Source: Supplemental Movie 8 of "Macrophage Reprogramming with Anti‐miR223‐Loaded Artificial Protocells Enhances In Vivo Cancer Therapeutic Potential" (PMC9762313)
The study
The authors make protocells, cell-like capsules about 2 µm across with a cross-linked protein–polymer membrane, inject them into living zebrafish larvae, and test whether they can serve as carriers to phagocytic immune cells.

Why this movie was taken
It is part of the basic description of what happens to protocells injected into the circulation, here in a peripheral vessel. A larva injected systemically at 2 days post-fertilization was filmed by time-lapse confocal microscopy 12 h after injection. The protocells carry no anti-miR cargo. Green is the FITC label on the protocells; grey appears to be transmitted light showing the tissue. No marker for vessel walls or immune cells is mentioned for this movie. The single panel includes an intersegmental vessel of the larva. The printed clock runs from 0 to 20 min over 25 frames (roughly 50 s apart, if evenly spaced). The larva's genotype and the movie's scale are not stated.

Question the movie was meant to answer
Where are the protocells in and around a peripheral vessel 12 h after injection, and does their position change over time?

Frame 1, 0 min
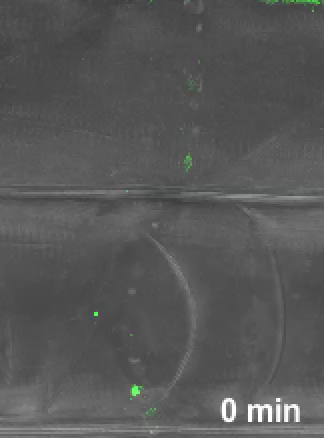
This is the trunk or tail of a zebrafish larva about 2.5 days old. Intersegmental vessels, narrow endothelial tubes roughly one blood cell wide, run along the somite boundaries and normally carry blood between the main axial vessels and the dorsal longitudinal vessel. The notochord probably lies between the two long parallel borders, with the arcs marking membranes of its large vacuolated cells; fine striations beside it are muscle sarcomeres.

The movie asks whether FITC-labelled protocells, 12 h after entering the blood, still circulate, stick to the endothelium, or sit in cells that carry them. In other zebrafish work, injected nanoparticles are cleared in the caudal vein by macrophages and scavenger endothelial cells (PMC9665412).

Here protocell signal is sparse, so most of this vessel is not filled with protocells. Several patches line up with small refractile bodies along a path crossing the somites and notochord, probably the intersegmental vessel. Taking the sarcomeres as about 1.9 µm long (PMC3179478), the brightest patch, near one notochord border, is about 2.5 µm across, close to a single protocell. The refractile bodies are about 1–2 µm, too small for whole blood cells, so they are probably protocells outside the confocal section. One compact spot sits off this line, perhaps outside the vessel. A dense band at the edge of the field may mark a larger vessel. A single frame cannot show which signals are moving.

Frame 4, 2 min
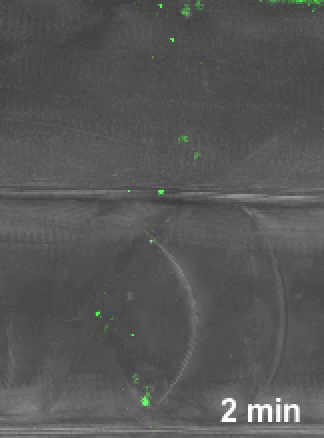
Some protocells are still travelling in the blood 12 h after injection, while a few stay put. The larger FITC patches along the probable intersegmental vessel do not persist: the bright patch beside one notochord border vanished within about a minute, and the similar one now nearby is probably a new arrival. The protocell-sized refractile bodies along the same path also change places, as expected for cargo carried by flow. Together they trace a bent course that fits the chevron-shaped somite boundary.

Blood normally crosses such a vessel in seconds, so each frame probably catches different particles; neither speed nor direction can be read. Fragmented patches may be protocells smeared by movement during scanning, lying partly out of focus, or clumped.

By contrast, the compact spot off the main path and two tiny spots hold their positions. These protocells or fragments are probably stuck to endothelium or held inside cells, though wall and leukocyte markers would be needed to tell. The band at the field's edge also persists, but it is cut off by the frame, and steady signal there could equally be tissue autofluorescence.

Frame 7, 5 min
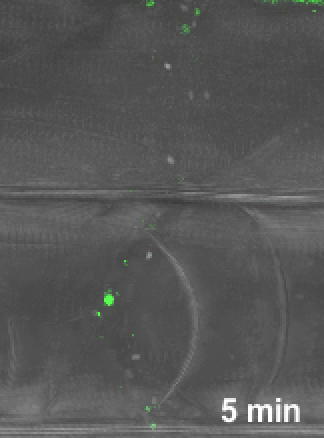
A circulating protocell may have paused in the vessel, though two frames cannot establish this. A large bright FITC body, absent at 3 min, lies at the bend of the chevron path at 4 min, and one is there again at 5 min, about 2 µm away. Blood would normally sweep free cargo away between frames, so if this is the same body, something is slowing it: a weak, rolling attachment to endothelium, transient lodging at the bend, or uptake by a slowly crawling leukocyte. A second protocell arriving by chance at nearly the same place is just as plausible. At about 2.7 µm across, the body is close to a single protocell, and no cell outline shows around it to favour uptake.

Elsewhere flow continues: the patch near the notochord border at 2 min is gone by 3 min, and refractile bodies and fragmented patches keep changing places.

The compact spot persists beside the newcomer, so it probably sits at the vessel's bend, perhaps on its wall, rather than off the path as I suggested.

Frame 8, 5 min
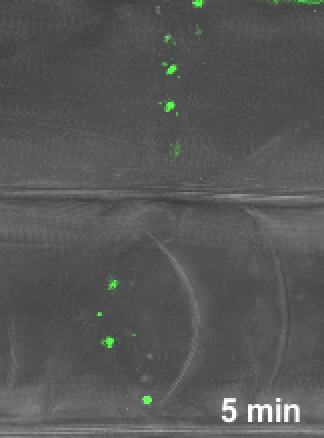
The vessel is now carrying its heaviest protocell traffic so far, within one frame interval. Where the previous frame had one large FITC body at the bend, several bright patches now line both limbs of the chevron path, from the far side of the notochord border down to the other border. They sit single file, as expected in a tube about one blood cell wide. Several protocells or clumps may have entered together, although one body caught repeatedly during a slow scan could also leave such a row.

The body at the bend is gone from its spot, with ragged patches on either side of it. My earlier suggestion of capture is therefore weakened: it was either held only briefly or was two separate passing bodies.

The compact spot at the bend and a tiny spot nearby have not moved while everything around them changed, which strengthens the case that they are anchored, to endothelium or inside a stationary cell.

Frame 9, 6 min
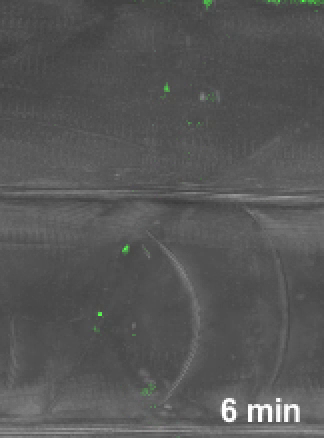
The burst of protocell traffic has passed through: nearly all the large FITC bodies that lined the vessel have gone within about a minute, leaving a few smaller or ragged patches at new positions. Blood therefore cleared most of that cargo without lasting capture, and delivery through this vessel looks intermittent.

Small refractile bodies still change places, so flow continues. Several now have faint, broken FITC signal on or beside them, including one near the far notochord border and a pair in the muscle region. At about 1–2 µm, most are the size of protocells and much smaller than blood cells, so faint FITC on them probably marks protocells partly out of the confocal section, rather than blood cells carrying cargo.

Many of these bodies lie beside the brighter FITC path rather than on it, so my single-vessel reading may be too simple: the left and right intersegmental vessels may overlap in this view, with one of them out of focus.

The compact spot at the bend and the tiny spot nearby remain fixed even after the burst, again indicating anchorage.

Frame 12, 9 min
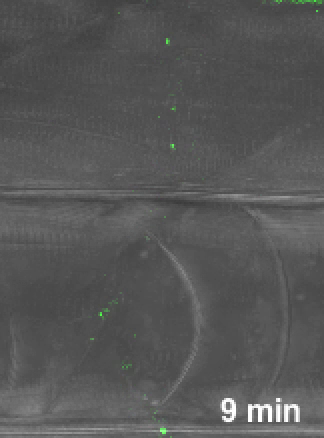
Protocell delivery through this vessel remains intermittent, and none of the new arrivals is clearly retained. At 7 min the path between the notochord borders holds almost no FITC beyond the fixed spots. At 8 min two large bright bodies occupy opposite limbs of the chevron, and by 9 min both are gone, replaced by small patches in the muscle region, one bright body at the far notochord border and a ragged trail beside the compact spot. That trail could be a clump passing during the scan or briefly touching the wall.

Several refractile bodies show no FITC at 7 min. They are protocell-sized, so this need not mean unloaded blood cells: transmitted light probably shows protocells that lie outside the confocal section. They again follow a course beside the FITC path, supporting two overlapping vessels at different depths.

The compact spot and the tiny spot nearby persist, so the anchored pool looks stable while circulating cargo turns over. The edge band also remains.

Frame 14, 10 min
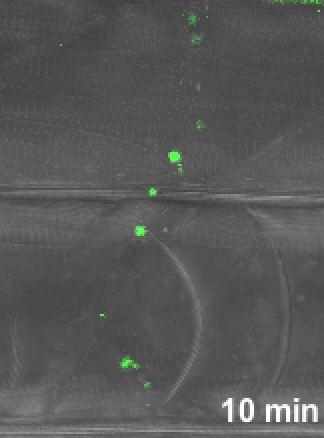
A second wave of protocell traffic is passing through, and two bodies may be pausing in the vessel. FITC patches reappear along the path within one frame. By 10 min, three compact bright bodies run single file across the notochord border, while the bright body at the far border has gone.

Patches at two sites, one near the end of the notochord arc and one on the limb toward the far border, stay within about a body width for two frames and brighten. The second already had faint signal there at 9 min. This could be slowed or lodged cargo, or successive arrivals; the earlier apparent capture lasted only briefly.

In the muscle, patches follow two separate columns, strengthening the two-vessel reading. One column carries mostly faint, ragged FITC, as expected if its protocells lie out of the focal plane.

The compact spot and edge band persist. The tiny spot near the former has faded to almost nothing. It had kept its place on the tissue until 9 min, so it may be bleaching, leaving focus or detaching, and its absence does not by itself undo the earlier evidence of anchorage.

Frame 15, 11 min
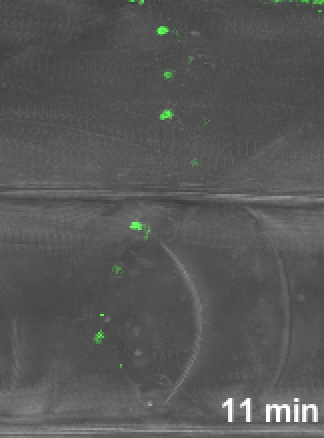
Blood flow has replaced most of the cargo again, with one possible exception. Of the three bodies strung across the notochord border, the two nearer the muscle are gone, and three different bright FITC bodies now sit single file deeper in the muscle. The body at the end of the notochord arc remains within about its own width for a third frame, though its outline is less round and has a ragged side. This modestly favours cargo slowed or lodged there, but successive arrivals remain possible.

The other candidate, on the limb toward the far border, has gone, so any hold there was brief. A tiny FITC spot remains close to where that patch lay. It is not the earlier fixed spot, which lay several micrometres closer to the bend and is not detected now; it is more likely passing cargo or a fragment.

In the muscle, bright compact bodies follow one column and faint ragged signal the other, consistent with two vessels at different depths. The compact spot and edge band persist.

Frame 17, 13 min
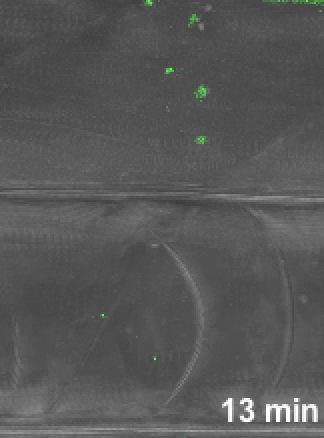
The cargo that seemed lodged at the end of the notochord arc has been released. At 12 min a dimmer, ragged patch still occupies the same site, and by 13 min it is gone. FITC therefore stayed within about 1 µm of one point on the tissue for four successive frames, roughly 2.5 min. This is the best case here for a temporary hold, although a run of arrivals cannot be excluded, and it gives no evidence of lasting capture.

Traffic fell at 12 min and then partly returned. At 13 min protocell signal occupies both columns in the muscle, while the notochord stretch carries almost no FITC and few refractile bodies. This fits uneven delivery of protocells, though some may lie outside the section. The column that carried only faint signal now holds larger, speckled patches, two beside small refractile bodies. These pairs are about protocell-sized and may each be one protocell recorded in both fluorescence and transmitted light.

The compact spot at the bend and the edge band persist. The fixed tiny spot is undetected at 12 min and only just visible at its old site at 13 min. A brighter tiny spot on the far limb at 13 min lies elsewhere, so it is probably passing cargo.

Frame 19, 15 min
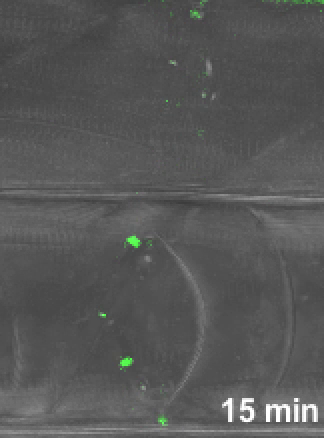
A fresh wave of protocells has moved into the notochord stretch of the vessel, which was nearly empty at 13 min. One compact FITC body lies near the far border at 14 min. By 15 min, two larger bodies occupy opposite limbs of the chevron and a smaller one sits at that border, while the muscle columns now carry mostly faint fragments. As before, speed and direction remain unreadable.

The large bodies are about 2.5–3 µm across, so each could be one protocell or a small clump, and no cell outline encloses them. Most of the bright cargo therefore probably travels free, although a thin leukocyte could escape notice. Several refractile bodies at 14 and 15 min carry little or no FITC; most are protocell-sized, but one in the muscle is about 5 µm long and could be a blood cell seen edge-on or a body stretched by the scan.

The compact spot at the bend persists but looks elongated at 15 min, with refractile bodies on and beside it. Cargo is probably passing it, which supports a site on or near the vessel wall. The tiny spot seen on the far limb at 13 min has gone and was probably passing cargo.

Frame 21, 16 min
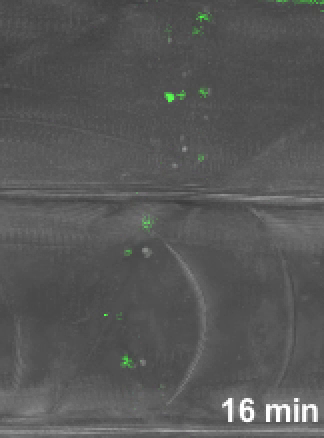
Flow has cleared the latest wave and brought in another, and the interval shows why retention is hard to judge here. The two large FITC bodies on opposite limbs of the chevron both leave within one frame, yet by 16 min a speckled patch occupies almost the same place on the limb toward the far border. Because that site was empty in between, this is probably a new arrival. Successive cargo can therefore mimic a lodged body, which weakens my suggestions of holds lasting only one or two frames. The body at the far border brightened in place before disappearing, so a short pause or replacement remains possible there.

In the muscle, one compact bright body and several speckled patches again occupy both columns. Some small refractile bodies carry no visible FITC, while at least one has a patch beside it; these are probably protocells at differing depths.

The spot at the bend is compact again, so its elongation was probably passing cargo. The dim tiny spot near it reappears at its old site at 15 min and is lost again at 16 min, as expected for anchored material at the edge of detection. A tiny spot on the muscle-side notochord border also stays fixed, as does the edge band.

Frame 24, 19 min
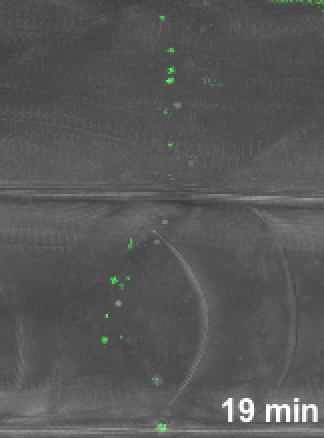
The vessel almost empties of protocells and then refills, so cargo is still circulating 12 h after injection. At 17 min FITC is nearly absent from both the muscle columns and the notochord stretch, though a few small refractile bodies remain. Two compact bodies lie beside the bend at 18 min, and by 19 min small patches line one muscle column in single file and continue around the bend to the far border. This may be a train of protocells, or fewer bodies caught repeatedly during the scan.

Several refractile bodies at 18 min carry no FITC; their size suggests protocells outside the confocal section, so they say little about whether blood cells carry cargo. At 19 min, one rounded body near the far border has speckled FITC within its outline. At about 3 µm across it is too small for a leukocyte and is probably a single protocell visible in transmitted light as well.

The compact spot at the bend persists through the lull, supporting a small anchored pool, and the edge band remains. The tiny spot on the muscle-side border is not detected. It has shown at the same place on the tissue several times before, so it may have dimmed below detection rather than left.

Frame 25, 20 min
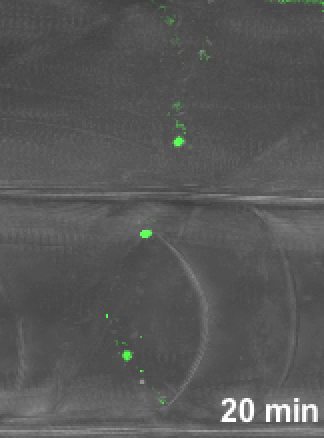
The protocells are still circulating as the movie ends. Blood flow has replaced the train of small FITC patches with three larger, compact bodies: one in a muscle column, one at the end of the notochord arc and one on the limb toward the far border. The arc-end site held almost no signal at 19 min, so its return to brightness fits repeated passage better than lasting capture there. Each body is about 2.5 µm across, close to one protocell, and no cell outline shows around it.

The rounded, FITC-speckled body near the far border has gone, as expected for a circulating protocell. In the second muscle column, ragged FITC again lies on and beside a small refractile body, probably protocells slightly out of focus.

The compact spot at the bend has kept its place on the tissue throughout, moving only with the larva's drift of about 3 µm. The dim tiny spot nearby is visible again at the same tissue position it held at the start, so it is probably anchored too and simply close to the detection limit. The edge band remains as well, though it could be autofluorescence. Overall, most cargo along this path is mobile, with no clear escape into tissue or uptake by leukocytes.

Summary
Intersegmental vessels are endothelial tubes about one blood cell wide that carry blood between the axial vessels and the dorsal side of the larva. None is labelled here. FITC-protocells and small refractile bodies trace a chevron-shaped path, probably two overlapping vessels. Scaled by the muscle sarcomeres (about 1.9 µm; PMC3179478), the bright bodies are about 2–3 µm across, close to single protocells. Most refractile bodies are 1–2 µm, too small for blood cells, and are probably protocells outside the confocal section.

Cargo still passes along this path 12 h after injection, in uneven pulses. A few patches at 0 min give way to a row of bright bodies at about 5 min, most of which leave by 6 min. Further groups appear around 10, 14–15 and 18–19 min, with near-emptying at 17 min. Three compact bodies are present at 20 min. The apparent hold at 4–5 min is no more than chance repetition would give. At the notochord arc's end, FITC stayed at one site from 10 to 12 min, the best case for a temporary hold, and was gone by 13 min.

One compact spot at the bend persists in every frame and moves only with the tissue, which drifts about 3 µm, so it is probably attached to tissue or inside a stationary cell.

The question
The movie answers this partly. Most protocell signal lies in single file along the probable vessel path and changes position between frames. The row at 5 min and its loss by 6 min, the near-empty path at 17 min and the refilling at 19 min show this best. A small pool stays in place, most clearly the bend spot. I see no clear escape into tissue.

Without wall or leukocyte markers, the movie cannot place cargo inside or outside the vessel, or free, wall-bound or phagocytosed. At about 50 s per frame, it gives no speed or direction; in this study's fast recording of an intersegmental vessel, protocells cross much of the field within a tenth of a second. The edge band is steady and partly fixed to the tissue, unlike the pulsing path, so it is more likely retained protocells or autofluorescence than flowing cargo.

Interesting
1. A tiny spot near the bend keeps the same place on the tissue: it is clear in every frame to 9 min, then only at times, including 15 and 20 min. It is probably a bound protocell or fragment near the detection limit. Confidence is moderate. Z-stacks with an endothelial reporter would test this.

2. In the muscle, patches form two columns about 7 µm apart, equally populated, but nearly all the brightest bodies lie in one. Left and right vessels at different depths explain this well, with the dimmer one out of focus. Confidence is fairly high; cargo on blood cells is not needed. Fast volumetric imaging with a vessel marker would confirm it.

3. Bright bodies recur near the arc end and on the limb toward the far border (10, 15, 20 min). Flow may slow there, as the 10–12 min hold suggests for the arc end, or the path may simply lie in focus. Confidence is low. High-speed tracking, alongside inert beads of the same size, would distinguish slowing from adhesion.

